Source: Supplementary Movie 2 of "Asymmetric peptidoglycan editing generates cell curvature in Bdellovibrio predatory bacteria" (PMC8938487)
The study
Bdellovibrio bacteriovorus is a small predatory bacterium that preys on other Gram-negative bacteria and replicates in their periplasm. The authors study Bd1075, a predator protein with a predicted peptidoglycan-modifying domain, and ask whether it affects predator cell shape and predation. They compare wild-type predators, a mutant lacking the gene (Δbd1075), and the mutant with the gene put back.

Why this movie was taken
It is the Δbd1075 example in a set of three, one per strain, from time-lapse experiments on single predator-prey encounters. Attack-phase B. bacteriovorus HD100 Δbd1075 were mixed with stationary-phase E. coli S17-1 prey and placed at once on a thin 0.3% agarose pad in Ca/HEPES buffer. Upright light microscope, 100x oil objective; no fluorescent marker is described for this experiment. Single greyscale panel, cropped to a small field; no clock or cell labels seen in the first and last frames. One frame per minute, 50 frames (about 49 min); the time since mixing at the first frame is not stated. Scale bar 2 µm.

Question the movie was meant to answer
How does a predator lacking bd1075 interact with a prey cell, and how long does each part of the encounter take?

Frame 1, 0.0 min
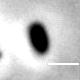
The cell here is almost certainly an E. coli prey cell, still intact and apparently not yet under attack. It is a smooth, plump rod about 2 µm long, the short form typical of stationary phase, and its dense contents make it uniformly dark. No predator projects from its sides or poles. The contrast is saturated, so a predator lying over it or already inside could be missed. Something dark just enters the field beside it, perhaps another cell, but too little shows to identify it.

From other work, an attack-phase Bdellovibrio, a curved rod much thinner than its prey, swims with a single flagellum, collides, and attaches by its non-flagellated pole. It opens a small port in the prey's outer membrane and wall and squeezes into the periplasm. Meanwhile, its enzymes cut crosslinks in the prey peptidoglycan, so the prey rounds into a bdelloplast in which the predator grows.

Bd1075 is predicted to modify peptidoglycan, possibly the predator's own. If it shapes the predator's wall, its loss could alter cell curvature and so how the predator enters or fits inside rounded prey. The experiment can therefore time attachment, entry and prey rounding in the mutant, for comparison with the other two strains.

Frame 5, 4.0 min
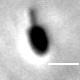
A Δbd1075 predator has arrived and attached end-on at one pole of the E. coli cell. The pole was bare through 2 min and carries a thin rod by 3 min, so attachment falls within that one-minute gap, and the approach itself was not caught. The rod is still there at 4 min, joined at nearly the same spot but tilted to a different angle. It therefore seems held at one end while the rest of the cell pivots, probably pushed by its flagellum or by jostling in the liquid film.

About 1.1 µm of predator projects, with no clear shortening between 3 and 4 min, so entry is not evident yet. In other work, attachment is followed by a pause, probably while the predator confirms that the prey is suitable and opens the port. The prey is still an elongated rod, without clear rounding. The predator looks nearly straight, which would fit a role for Bd1075 in curvature, although a curved cell viewed edge-on could look the same.

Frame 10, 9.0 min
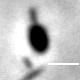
The Δbd1075 predator stays anchored at the prey pole and has not visibly begun to enter. It has now held the same site for at least six minutes, since it was first seen there at 3 min, with about 1.1 µm still outside. Its small swings from minute to minute pivot about the junction, so the contact looks firm rather than a passing collision. Losing Bd1075 evidently does not prevent stable attachment here.

The predator is probably consolidating its grip and working on the port, which in other work involves type IV pili and secreted wall-modifying enzymes; none of this is visible. The E. coli cell remains elongated but is slightly plumper than before attachment: about 1.6 times as long as wide, against about 1.75. The change is small enough for focus to contribute, but it could be the first loosening of the prey wall by predator enzymes acting from outside.

Thin cells appear beside the prey at 7 and 9 min but are absent at 8 min. They are probably free-swimming predators, their apparent lengths affected by motion and tilt; none has attached to this prey.

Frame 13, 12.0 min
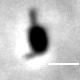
A second thin cell, probably another Δbd1075 predator, has reached the opposite pole of the E. coli cell. That pole was free at 10 and 11 min, so contact came within the last minute. About 0.7-0.8 µm of the newcomer projects obliquely, and the rest may overlap the prey. One frame cannot separate attachment from a passing collision, since Bdellovibrio often touches prey reversibly before committing; staying at the same site would argue for attachment. It could be one of the swimmers seen at 9 min, but those left view and cannot be traced.

The first predator remains anchored at its original pole, now for at least nine minutes, with still about 1 µm outside. It has therefore not begun measurable entry, and is probably still preparing the port. The prey keeps its elongated shape; the slight change at the newly contacted pole is probably overlap with the second cell rather than wall remodelling.

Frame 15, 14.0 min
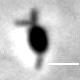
The second Δbd1075 predator has stayed in contact with the E. coli cell for two minutes, so this was more than a single collision, although the hold may be loose. It lies obliquely across the pole at 12 and 13 min, then stands nearly end-on at 14 min with about 1 µm outside, as if swinging about one tip. A swap for a different swimmer between frames cannot be excluded. As it swings out, the prey pole regains its tapered outline, which supports overlap, not wall remodelling, as the cause of the earlier change there.

Within the last minute a third thin cell, probably another predator, has arrived beside the first. Its inner end meets the base of the first predator, so it may be touching the prey, the other predator, or merely crossing them.

The first predator still projects about 1.1 µm after at least eleven minutes, so entry is not visible. The prey is still longer than wide, but it remains plumper than before attachment, with a length-to-width ratio near 1.6 instead of 1.75, which may be slow early rounding. In other work, usually only one of two attached wild-type predators enters an E. coli cell [PMC3276566], so these neighbours may become competitors.

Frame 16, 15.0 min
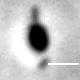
The second Δbd1075 predator appears to have let go of the E. coli cell, so its contact, which lasted between two and four minutes, was probably reversible. A thin cell, probably the same one, now lies obliquely just off that pole with a clear gap between them, although a different swimmer passing by is possible. The third cell has also left, so it was only crossing or briefly touching the others. In other work, Bdellovibrio often releases prey after an initial reversible contact, before committing to invasion.

The first predator, by contrast, remains seated at its original pole after at least twelve minutes, which suggests a firmer bond. It still projects about 1.1 µm, so entry has not measurably begun. The prey stays elongated and has hardly changed in the last minute. Over the whole attachment, however, it has become plumper, from about 1.75 to about 1.55 times as long as wide, a gradual change that suggests its wall is slowly being loosened.

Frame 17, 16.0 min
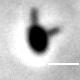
Another Δbd1075 predator, probably, has met the flank of the E. coli cell, nearer the end that carries the first predator. About 0.8 µm of it projects from a site that was bare at 15 min. The thin cell beside the opposite pole is gone, so this may be the same predator trying a new spot, but a different swimmer could equally have arrived within the minute. After the earlier short-lived contact, one frame is not enough to call this attachment. Its shorter visible length could reflect tilt or overlap with the prey, and is not evidence of entry.

The first predator has now held its pole for at least 13 minutes. It shifts slightly together with the prey, as expected if the two are firmly joined, and still shows about 1.1 µm outside. Entry is not measurable, and the predator is probably still preparing the port; the prey's slight plumpness compared with its unattacked shape could mean that wall-loosening is already under way. The first predator's presence evidently does not stop other predators from touching the same prey.

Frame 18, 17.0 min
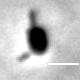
The flank contact by the extra predator was brief: the site on the E. coli cell that held it at 16 min is bare again, so it bound for less than about two minutes, if it bound at all. A thin cell about 0.8-0.9 µm long now lies just off the opposite pole, with a narrow pale gap between it and the prey. It may be the same Δbd1075 predator moving on or another swimmer. Such repeated touching and leaving fits reversible sampling of the prey surface, although chance collisions in the thin liquid film would look similar.

The first predator is still anchored after at least 14 minutes, tilting slightly about its junction with the prey. Its visible part, about 1.1 µm, is within the earlier range, so entry is still not measurable. The prey is now about 1.5 times as long as wide, against about 1.75 before attachment. The blunter look of its free pole in this one frame could be focus or tilt, but the gradual loss of elongation is more likely slow, partial rounding, with the predator still outside.

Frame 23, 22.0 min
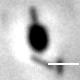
The first Δbd1075 predator is still outside in the pre-entry phase. It has now held the same pole of the E. coli cell for at least 19 minutes, with about 1.1 µm outside throughout this interval and only slight tilting about the junction. Port-making may be progressing out of sight. The wait is not unusual: in other work, wild-type predators took about 27 minutes from contact with E. coli to complete entry [PMC3276566].

The prey has kept its shape since 17 min, about 1.8 µm long and 1.2 µm wide, and the blunter free pole seen then has not developed further. It remains shorter and broader than before attachment, about 1.5 rather than 1.75 times as long as wide, so partial rounding has persisted across several frames. It is still far from a sphere.

The thin cell off the free pole left within a minute, and no other cell touched the prey from 18 to 21 min. At 22 min two more cells, probably swimming predators, appear near that pole. The nearer, fainter one leaves a narrow gap, so contact is not shown, and its length of about 1.6 µm may include motion blur.

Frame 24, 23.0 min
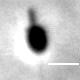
The two free cells near the unoccupied pole of the E. coli cell have gone within the minute, leaving that pole bare. They were therefore probably swimming past, and the nearer one had not attached. The prey still has one lasting partner, the first Δbd1075 predator, now in place for at least 20 minutes.

That predator and the prey have shifted together by about 0.1 µm while keeping the same junction, as expected if they are firmly joined. The predator's outer tip moved by about as much as the prey pole did, so its visible length is still about 1.1 µm and it has not slid inward. The prey is close to 1.8 µm long and 1.2 µm wide, little changed in the last minute. The slightly fuller look beside the junction could be focus or tilt in a single frame, but the partial rounding built up since attachment is still there. The pair remains in the pre-entry phase, with any work on the port hidden at this resolution.

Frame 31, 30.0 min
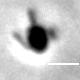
The first Δbd1075 predator remains in pre-entry attachment, now at least 27 minutes after it was first seen on this pole. It still projects about 1.1 µm, and the slightly shorter look at 30 min is within the earlier variation from tilt and focus, so entry is not measurable. The E. coli cell has hardly changed since 23 min: about 1.8 µm long and 1.2 µm wide through 29 min, when it was still close to 1.5 times as long as wide. Its partial rounding has therefore nearly levelled off, short of a sphere. Port-making may be slow or stalled; a predator that never commits would look the same so far.

Other cells, probably predators, keep visiting. One met or crossed the base of the first predator at 24 min and was gone at 25 min; another lay just off the prey's shoulder at 26 min and had left by 27 min. At 30 min two arrive within the last minute, on opposite flanks: a slender cell reaching the prey near its free pole, and a shorter, blurred one, probably tilted or moving. Given the earlier brief visits, these contacts may also be reversible.

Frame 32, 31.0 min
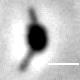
A second Δbd1075 predator may now be anchored beside the free pole of the E. coli cell. The slender cell that reached this spot at 30 min has probably swung about its inner end by roughly 100°, from lying back along the prey's flank to pointing away from the pole. Its contact point stayed within about 0.3 µm, and about 1.3 µm remains outside, similar to before. That fits pivoting on one attached tip, but a different swimmer could have replaced it, and the similar posture at 14 min was lost within a minute. The blurred cell on the opposite flank has gone, so its contact, if any, was brief.

The first predator has held its pole for at least 28 minutes, with about 1.1 µm still outside, so entry remains unmeasurable. The prey's free pole looks blunter, but the newcomer overlaps that edge. The prey's overall shape, about 1.5 times as long as wide, is that of the partly rounded cell seen since about 17 min, with no further change.

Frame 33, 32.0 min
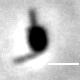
The second Δbd1075 predator is still in contact with the free pole of the E. coli cell, now for at least two minutes if it is the same cell, but its hold looks looser than a settled tip attachment. It has swung by about 40°, and its junction has shifted some 0.2-0.4 µm toward the end of the pole, so that it now lies almost tangentially across it. About 1.5 µm is visible, so nothing suggests entry. A mobile tip or side-on contact would fit reversible binding, which weakens my suggestion of a fixed anchor at 31 min; pivoting about a tip hidden against the prey remains possible.

The first predator keeps its junction at the opposite pole after at least 29 minutes, with about 1.1 µm still outside. It tilts slightly and shifts with the prey, as a firmly joined cell would. The prey remains about 1.8 µm long and 1.2 µm wide, holding its partly rounded shape without further change.

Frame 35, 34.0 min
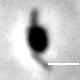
The second Δbd1075 predator is probably still held at the free pole of the E. coli cell, now for at least four minutes if it is one cell, which would make it the longest of the later contacts. It kept its tangential posture through 33 min, then swung by roughly 110-120° to point away from the pole, while its junction moved only about 0.2 µm. So wide a swing about nearly the same place favours a flexible hold at one tip over the side-on contact I allowed at 32 min. About 1.4 µm still projects, so entry is not evident.

Another thin cell, probably a predator, lay between this cell's outer end and the prey's flank at 33 min and was gone at 34 min. It may have knocked the second predator round, or even replaced it.

The first predator remains anchored after at least 31 minutes, with about 1.1 µm outside. The prey keeps its partly rounded form, neither shorter nor rounder than it was two minutes ago.

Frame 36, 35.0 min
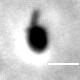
The second Δbd1075 predator has let go of the E. coli cell, leaving the free pole bare and smoothly rounded. If one cell made that contact throughout, it held on for at least four minutes but less than six. Entry is an unlikely explanation, because about 1.4 µm was still outside a minute ago. This weakens my reading of a lasting hold at one tip: the cell may have pivoted on its tip, but the bond was still reversible. Why it released is not visible; weak adhesion, its own flagellar motion or a knock from another swimmer could all do it.

The first predator keeps its junction after at least 32 minutes, tilting slightly, with about 1.0 µm outside. That is at the short end of its earlier range, so inward movement is not established. The prey, a little over 1.7 µm long and 1.2 µm wide in this frame, remains partly rounded. The slightly squarer shoulder beside the junction is too small to read as a separate change in the wall.

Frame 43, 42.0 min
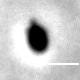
The first Δbd1075 predator has begun entering the E. coli cell, after at least 35 minutes attached to this pole. Its visible part is still near 1.0 µm at 38 min, drops through about 0.75 µm at 39 min to 0.5 µm by 40 min, and is just under 0.4 µm at 42 min. Roughly half the cell therefore went in within two minutes, and the rest is moving more slowly. The stub remains shortened at the same junction for three frames, and the prey pole now tapers up to meet it, so tilt or partial detachment is less likely than entry.

The port must now be open, so the earlier possibility of a stalled or uncommitted predator no longer holds. The predator is probably squeezing through the outer membrane and wall into the periplasm, perhaps pulled by pili; its tight fit may push out the pole. The prey was already partly rounded when entry began, at about 1.45 times its width in length, which fits wall-loosening before passage: in other work, E. coli also starts to round before a wild-type predator goes in [PMC3276566]. Loss of Bd1075 does not block the start of entry here.

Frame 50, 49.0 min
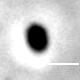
The first Δbd1075 predator has apparently finished entering the E. coli cell and now probably lies in its periplasm. Its outer stub shrinks steadily from just under 0.4 µm at 42 min to a small nub at 44 min, and nothing measurable projects from about 45-46 min onward. This steady loss at one site favours entry over detachment, and shows that the slow phase after 40 min was continued inward movement, not a lasting stall. Visible entry thus took about 7 minutes, after about 35 minutes of attachment.

The prey pole that tapered around the predator is now blunt, probably as its wall relaxes behind the last of the predator. As entry ends the prey becomes rounder again, reaching about 1.75 µm long and 1.27 µm wide, or 1.37 times as long as wide against 1.75 before attachment. Rounding was therefore gradual and mostly preceded entry, and the prey is an ovoid bdelloplast, not a sphere. In other work, the port is then resealed, but that is not visible here.

Loss of Bd1075 therefore does not prevent invasion in this encounter. In the single wild-type and complemented examples, entry took about 2-3 and 4 minutes, so this one is slower, but one encounter per strain cannot show that the gene is the cause. The predator's shape inside the dark prey remains hidden.

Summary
A Δbd1075 Bdellovibrio invaded an E. coli cell by attaching to one pole, waiting, then passing into it. It attached between 2 and 3 min. For about 35 min it stayed at that pole with about 1.1 µm outside, tilting about one junction. From other work, a predator at this stage secures its grip, opens a port and loosens the prey wall; none of that molecular work is visible here, but its effect on prey shape probably is.

The prey rounded slowly while the predator was still outside. Its length-to-width ratio fell from about 1.75 before attachment to about 1.6 by 9 min and 1.5 by 17-22 min, then nearly levelled off. It fell again to about 1.37 as entry finished, leaving an ovoid cell about 1.75 by 1.27 µm.

Other cells, probably predators, touched the prey and left. The longest contact, at the free pole from 30 to 34 min, was gone by 35 min.

Entry began between 38 and 39 min. About half the predator was in by 40 min, the rest went more slowly, and nothing projected from about 45-46 min. The predator then probably lay in the periplasm.

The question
The movie answers this for one encounter. A predator lacking bd1075 can attach firmly at a prey pole (absent at 2 min, present at 3 min), remain there for about 35-36 min, and apparently enter over about 7 min (38 to 45-46 min). Frames at 14, 22 and 32 min show the long attachment; those at 39, 40, 42 and 44 min show the projecting part shrinking.

Loss of Bd1075 therefore does not block invasion here. In the paper's single wild-type and complemented movies, the predator waited about 25 and 29 min and entered in about 2-3 and 4 min. In other work, wild-type predators took about 4.4 min to enter E. coli [PMC3276566]. This mutant is slower in both steps, but one encounter per strain, with attachment at a pole here and on the flank in the other two, cannot assign the delay to the gene. The mutant looks fairly straight outside its prey, whereas wild-type and complemented predators are often visibly bent. Its fit inside the dark prey, and any later growth, are not shown.

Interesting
1. Prey rounding started long before entry, while the predator was outside. Predator enzymes probably loosen the prey wall through the contact site. My confidence is moderate: the trend holds at several outline thresholds, and both other strains also round their prey before entering, but focus may contribute to the earliest part. Tracking many prey, with unattacked neighbours and predators lacking prey-rounding endopeptidases as controls, would test it.

2. The mutant's prey was less round at entry. Just before entry its length-to-width ratio was about 1.45, whereas the wild-type and complemented predators' prey were nearly circular (about 1.0-1.1), then became ovoid (about 1.3) once the predator was inside. Prey orientation or the site of attachment could explain this. Confidence is low with one cell each; measuring prey shape at the moment of entry in many cells would settle it.

3. Entry looked fast, then slow: about 0.2 µm per minute from 38 to 40 min, then about 0.05 µm per minute, with the prey pole tapering around the predator. The trailing half may meet more resistance, perhaps from a tight port, prey turgor or a straight cell that fits less easily. My confidence is moderate for the two speeds and low for the cause. Faster imaging with labelled predator and prey envelopes, in all three strains and at different osmolarities, could test this.

4. Later visitors left within minutes while the first predator stayed. They may be sampling reversibly, or an occupied prey may be harder to commit to. The departures are clear, but cell identity and cause are uncertain. Labelled predators could be offered occupied and unoccupied prey, comparing contact times.

